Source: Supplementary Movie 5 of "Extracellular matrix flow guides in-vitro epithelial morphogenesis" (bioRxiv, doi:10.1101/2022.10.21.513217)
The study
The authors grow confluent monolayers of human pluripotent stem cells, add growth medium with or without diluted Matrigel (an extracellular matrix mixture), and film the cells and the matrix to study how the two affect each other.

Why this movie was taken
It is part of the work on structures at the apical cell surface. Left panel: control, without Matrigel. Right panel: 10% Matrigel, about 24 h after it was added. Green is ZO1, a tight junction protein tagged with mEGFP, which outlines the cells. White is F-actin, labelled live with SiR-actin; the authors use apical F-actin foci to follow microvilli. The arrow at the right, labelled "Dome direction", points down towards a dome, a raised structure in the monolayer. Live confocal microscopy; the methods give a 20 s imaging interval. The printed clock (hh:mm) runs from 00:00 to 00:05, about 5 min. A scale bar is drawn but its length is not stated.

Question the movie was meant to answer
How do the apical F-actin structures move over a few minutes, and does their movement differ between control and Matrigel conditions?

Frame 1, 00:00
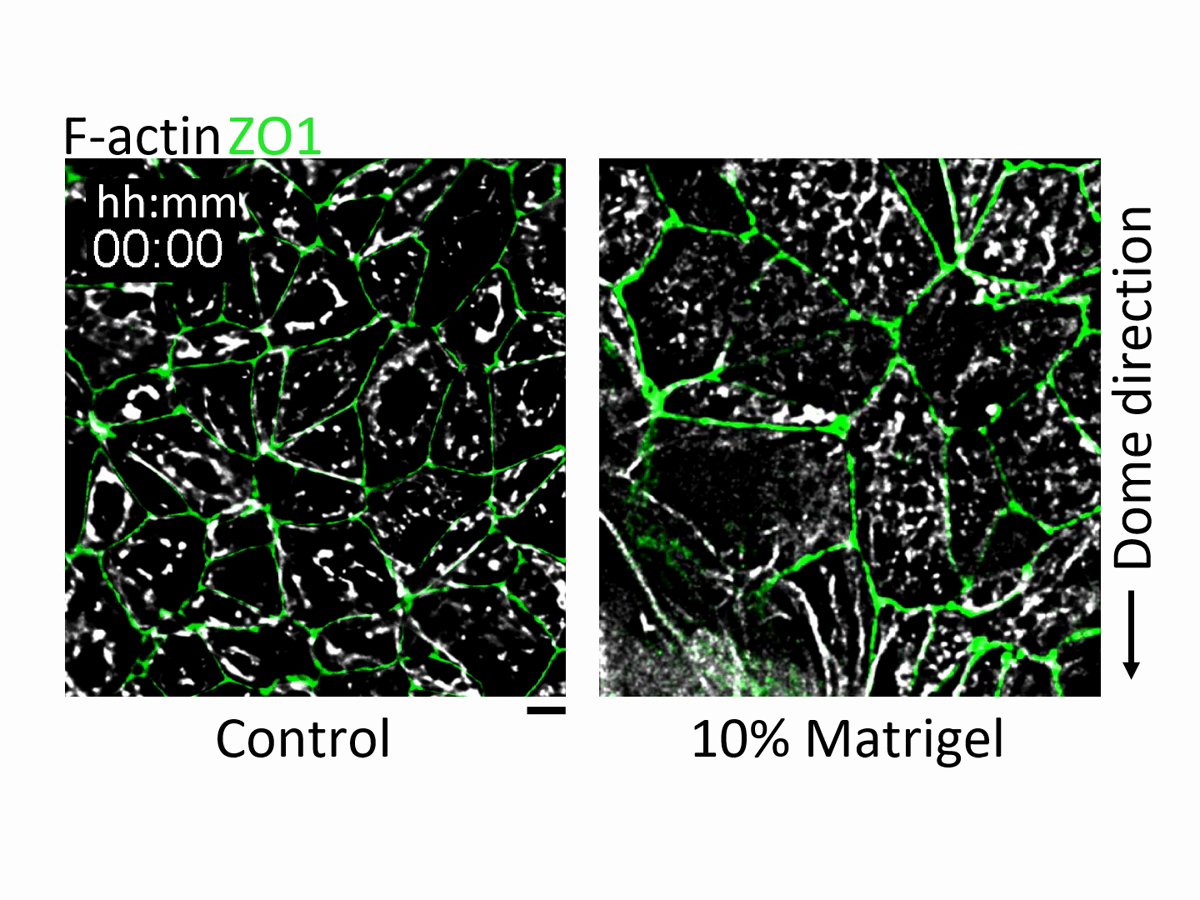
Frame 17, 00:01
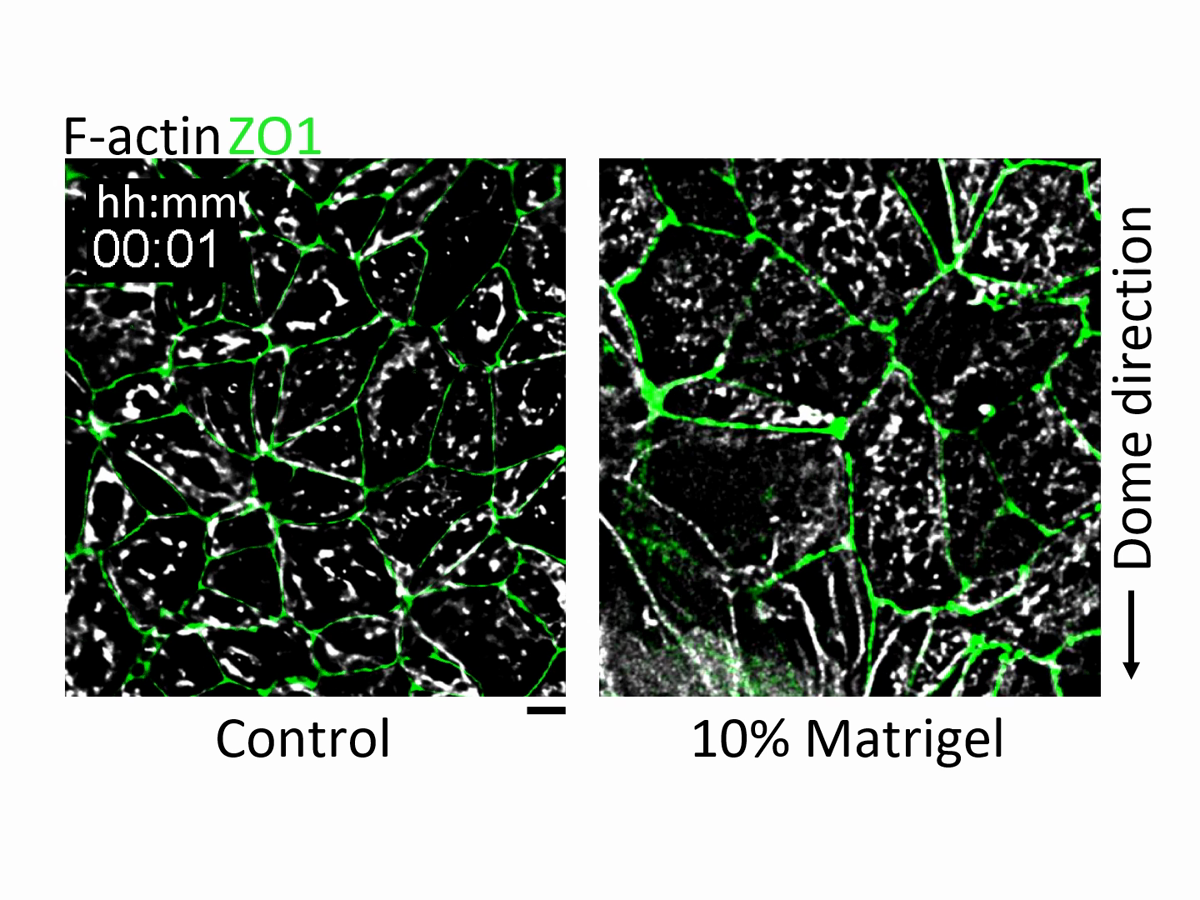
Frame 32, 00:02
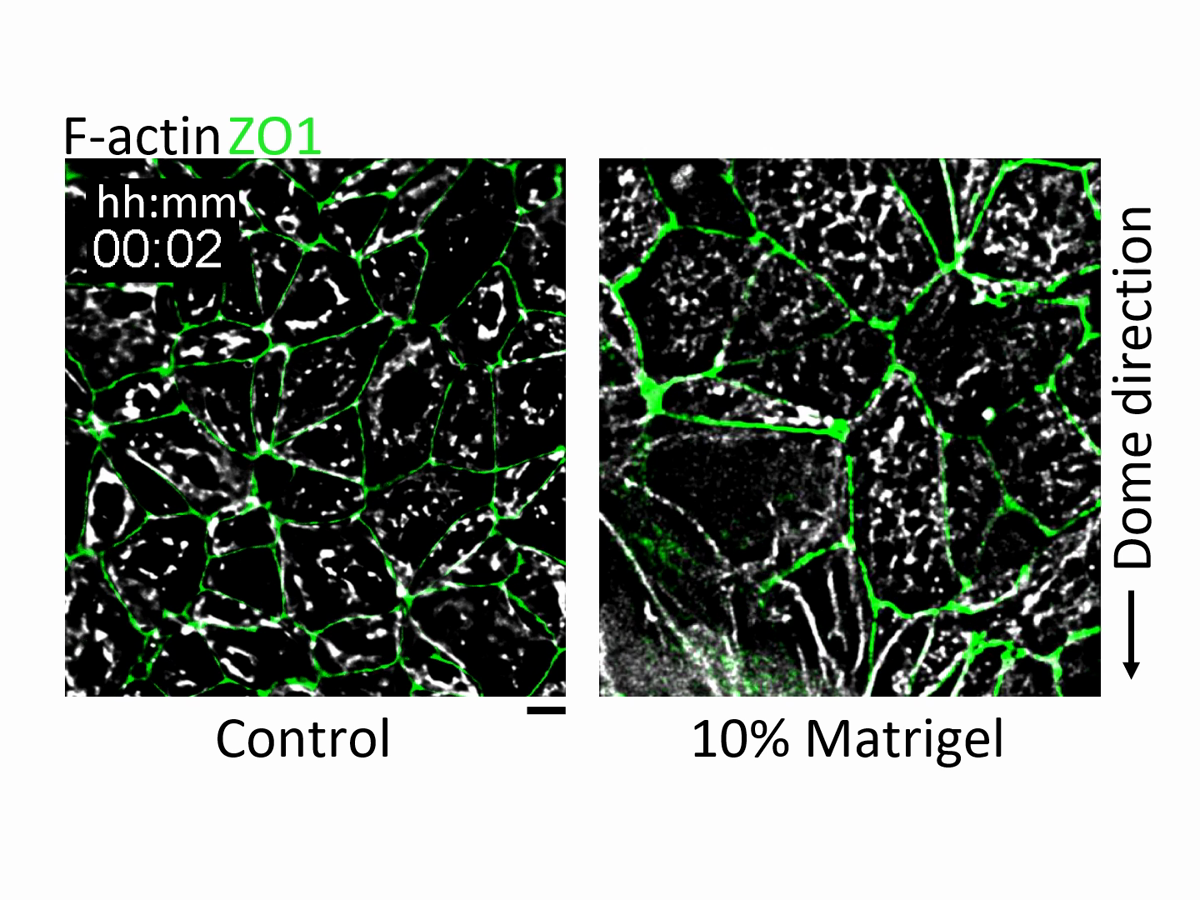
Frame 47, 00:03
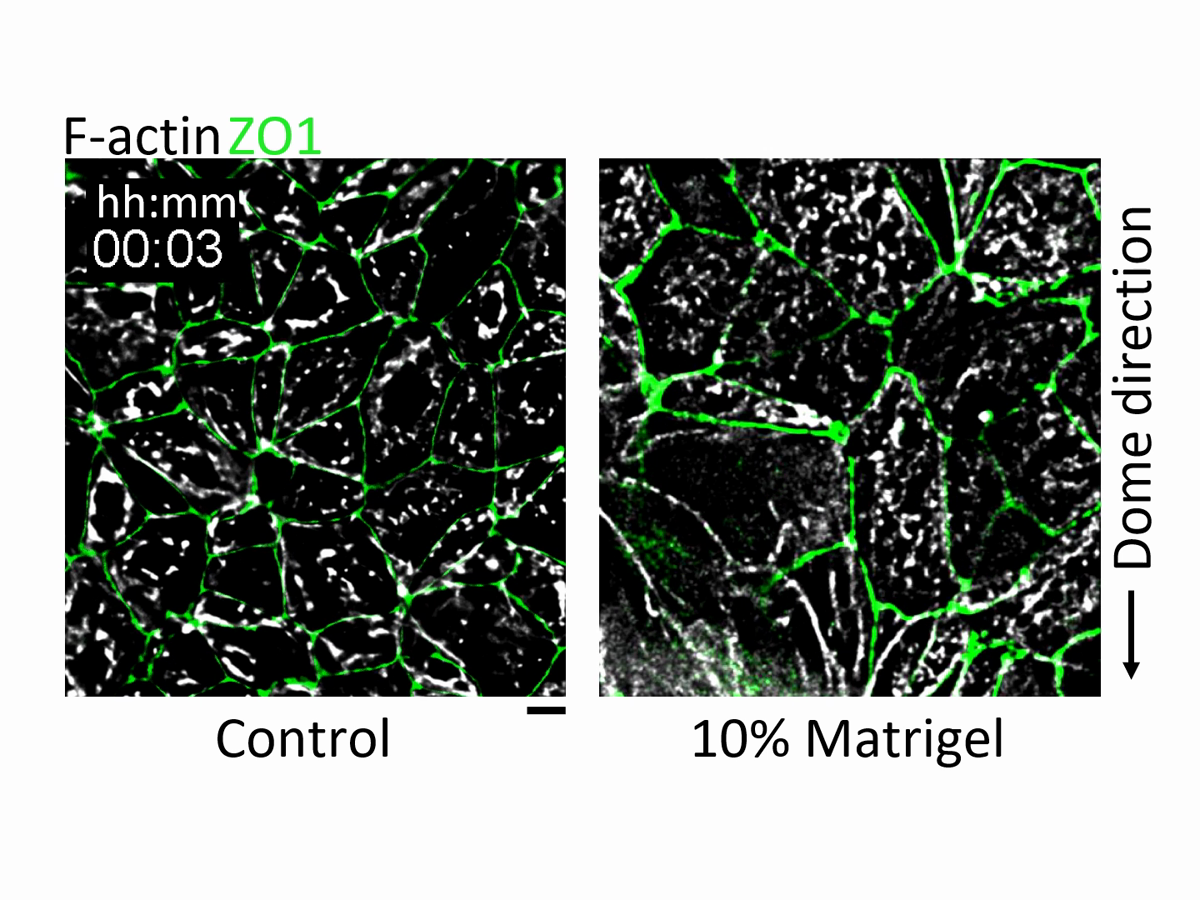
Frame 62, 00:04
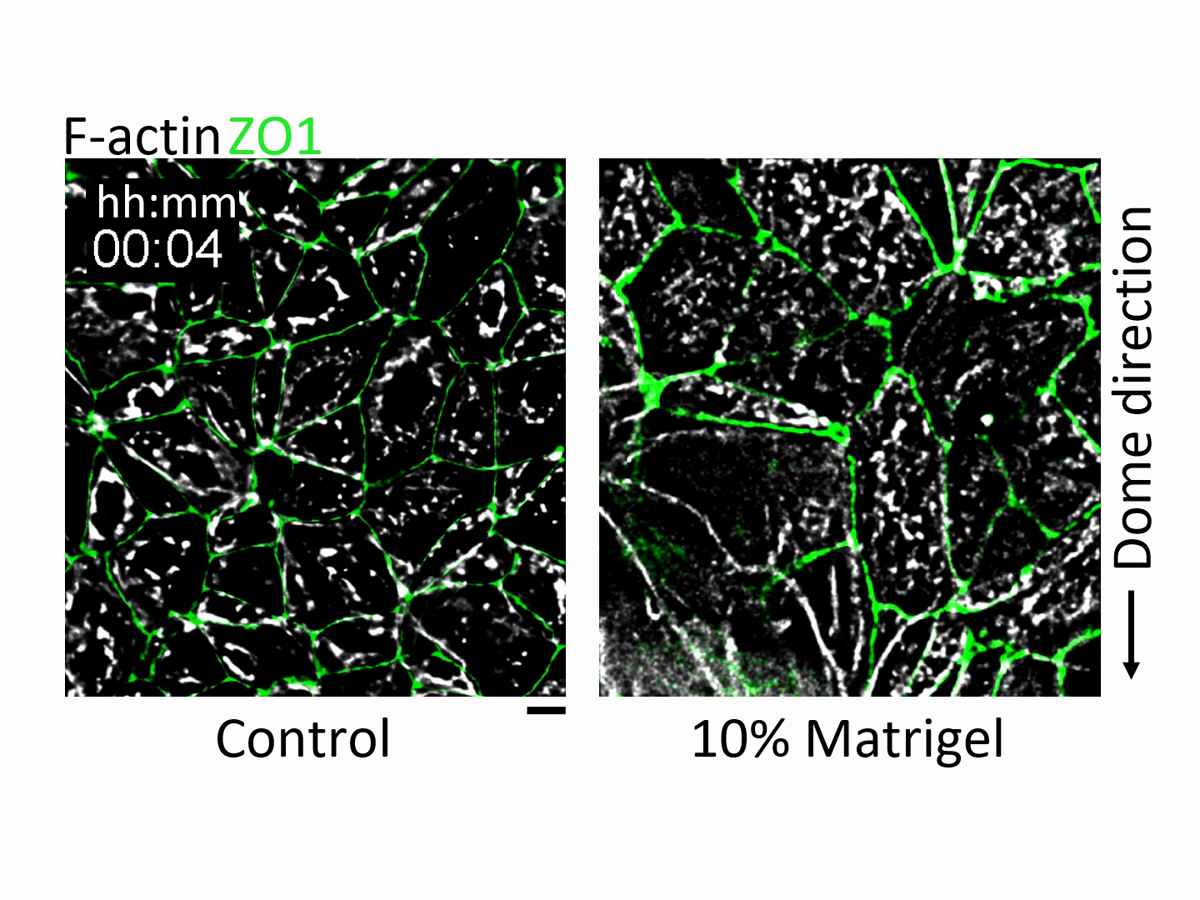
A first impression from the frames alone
Apical actin foci remodel in opposite directions in two cells of the same sheet. Frames: in the broad cell, scattered dots join into a branched patch by 00:03, then rods at 00:04, and a ring-like cluster at 00:05. The long cell starts as the most connected meshwork and loses its fine links, leaving separate thick clumps. The ZO1 belts keep their neighbours throughout. Inference: each cell controls its own apical cortex, perhaps through local actomyosin pulses or flow, rather than following one tissue-wide or matrix-imposed programme. The two cells could also be at different phases of one slow cluster-and-disperse cycle; five minutes is too short to tell. A uniform focus change would not easily give opposite trends, but local tilt could contribute.

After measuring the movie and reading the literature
One cell's actin gathers; opposite change unproven
In one of six measured cells under Matrigel the actin dots on the upper surface gathered into larger patches over about five minutes, but the claim that a second cell did the opposite depends on how the dots are measured, and a change of height in the image could explain part of the first.

The cells under Matrigel carry many small apical actin foci, which the authors take as microvilli. The first reader saw foci join in a broad cell and separate in a long one, and inferred that each cell runs its own cortex. The tests this needs most cannot be run: there are no z-stacks, no myosin signal, no longer series, and none of the other four movies shows live actin. The movie holds six distinct images about a minute apart. The opposite trend itself did not pass the tests I could run.

The broad-cell half stands as an observation. Its clusters grow in six of six measures, also without the first image; among six Matrigel and five control cells it is the only one to rise this strongly throughout. One eroded high-threshold mask and one half-cell do not show the rise.

The long-cell half is weak. Its clusters shrink in three of six measures, at low thresholds, and not in the three that follow brighter actin. Two half-cells do not decline, and a threshold-free feature size rises in both cells. Against me, the low-threshold fall persists when the first image is dropped, and at threshold 80 the two cells diverge about as much as the top 9% of window pairs. But they were picked by eye, and strong drifts occur in 15-17% of Matrigel windows and 31-33% of control windows.

The cause of the broad-cell rise is untested. Dim junctions next to it brighten up to twofold, as a height change would give, and blur moves the measure by a similar amount. Across windows, junction brightness goes with cluster size at a fixed threshold (rho 0.53, p 0.02), but not once brightness is matched (rho 0.12, p 0.62), while the broad-cell rise remains. I therefore give real local coalescence and height change about equal weight. Tracked apical area falls 8% there and 4% in the long cell, but control polygons drift by -1.5 to +10% with this method.

More generally, foci in six of six Matrigel cells measured have step-to-step correlations of 0.45-0.76, against 0.81-0.92 in four of five control cells; the fifth, dim, spans 0.44-0.92. This is one field per condition.

Figure 6 and the supplement report foci speed, distance and angle, not connectivity. The nearest paper I opened describes apical actin structures fusing in individual multiciliated cells. What is left as new is one cell of a different type. Readers of Fig. 6 should note that in the long cell junctions move 0-11 px while actin moves 10-12 px.

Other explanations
1. Opposite, cell-autonomous programmes or two phases of one cycle: about 10%. For: opposite sign in 3 of 6 measures, still there without image 1; gap in the upper 9% of window pairs at threshold 80. Against: absent in 3 of 6 measures, same sign in the threshold-free measure, two eye-chosen cells, six images, no period measurable.
2. Actomyosin-driven coalescence with apical contraction in the broad cell: one version of the favoured account, mechanism untested. For: larger clusters, more actin and about 8% smaller tracked area. Against: the long cell shrinks about 4%, three control polygons change -1.5, +7.8 and +10% by the same hand-vertex method; no myosin signal.
3. Uniform focus drift or bleaching alone: about 5%. Against: Matrigel-panel sharpness 9.27 to 9.09, mean actin 34.7 to 33.1, and different cells change differently.
4. Saturation or display scaling: unlikely; saturated pixels at most 0.7% (broad) and 2.3-3.3% (long). Raw scaling unknown.

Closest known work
Nearest opened: PMC11942550 (passages read), Xenopus multiciliated cells: stochastic calcium bursts in individual cells fuse and extend apical actin structures through myosin, with apical contraction. Same: separate apical actin dots joining in individual cells. Differs: cell type, calcium and perturbations measured. What is left as new: only that one human pluripotent cell under Matrigel shows such gathering in about 5 min, cause untested.
PMC10238495 (passages read): zebrafish microridges merge, split and fluctuate; measured in each cell's own frame. Differs: stable ridges, in vivo.
PMC3174941 (passages read): asynchronous amnioserosa pulsations with medial actomyosin coalescence. Same kind as the reader's inference; differs: Drosophila, myosin measured.
Not opened, search abstract only: PMC4309568 (microridge length and branching dynamics); PMC13200699 (transient branched actin networks become microvilli in minutes).

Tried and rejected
My first reading that the long-cell fall came almost only from image 1: rejected, since the low-threshold fall continues without it. My first reading that focus is the main cause of the broad-cell rise: weakened, since local ZO1 change does not predict brightness-matched cluster size. Whole-field plane tilt (R2 0.15, 0.09) and global blur or bleaching: rejected as sole cause. Skeleton branch density: no clear trend. Rigid drift: rejected, nodes move in different directions. First null used overlapping windows; repeated without overlap within each grid. Cell polygons are hand-drawn.

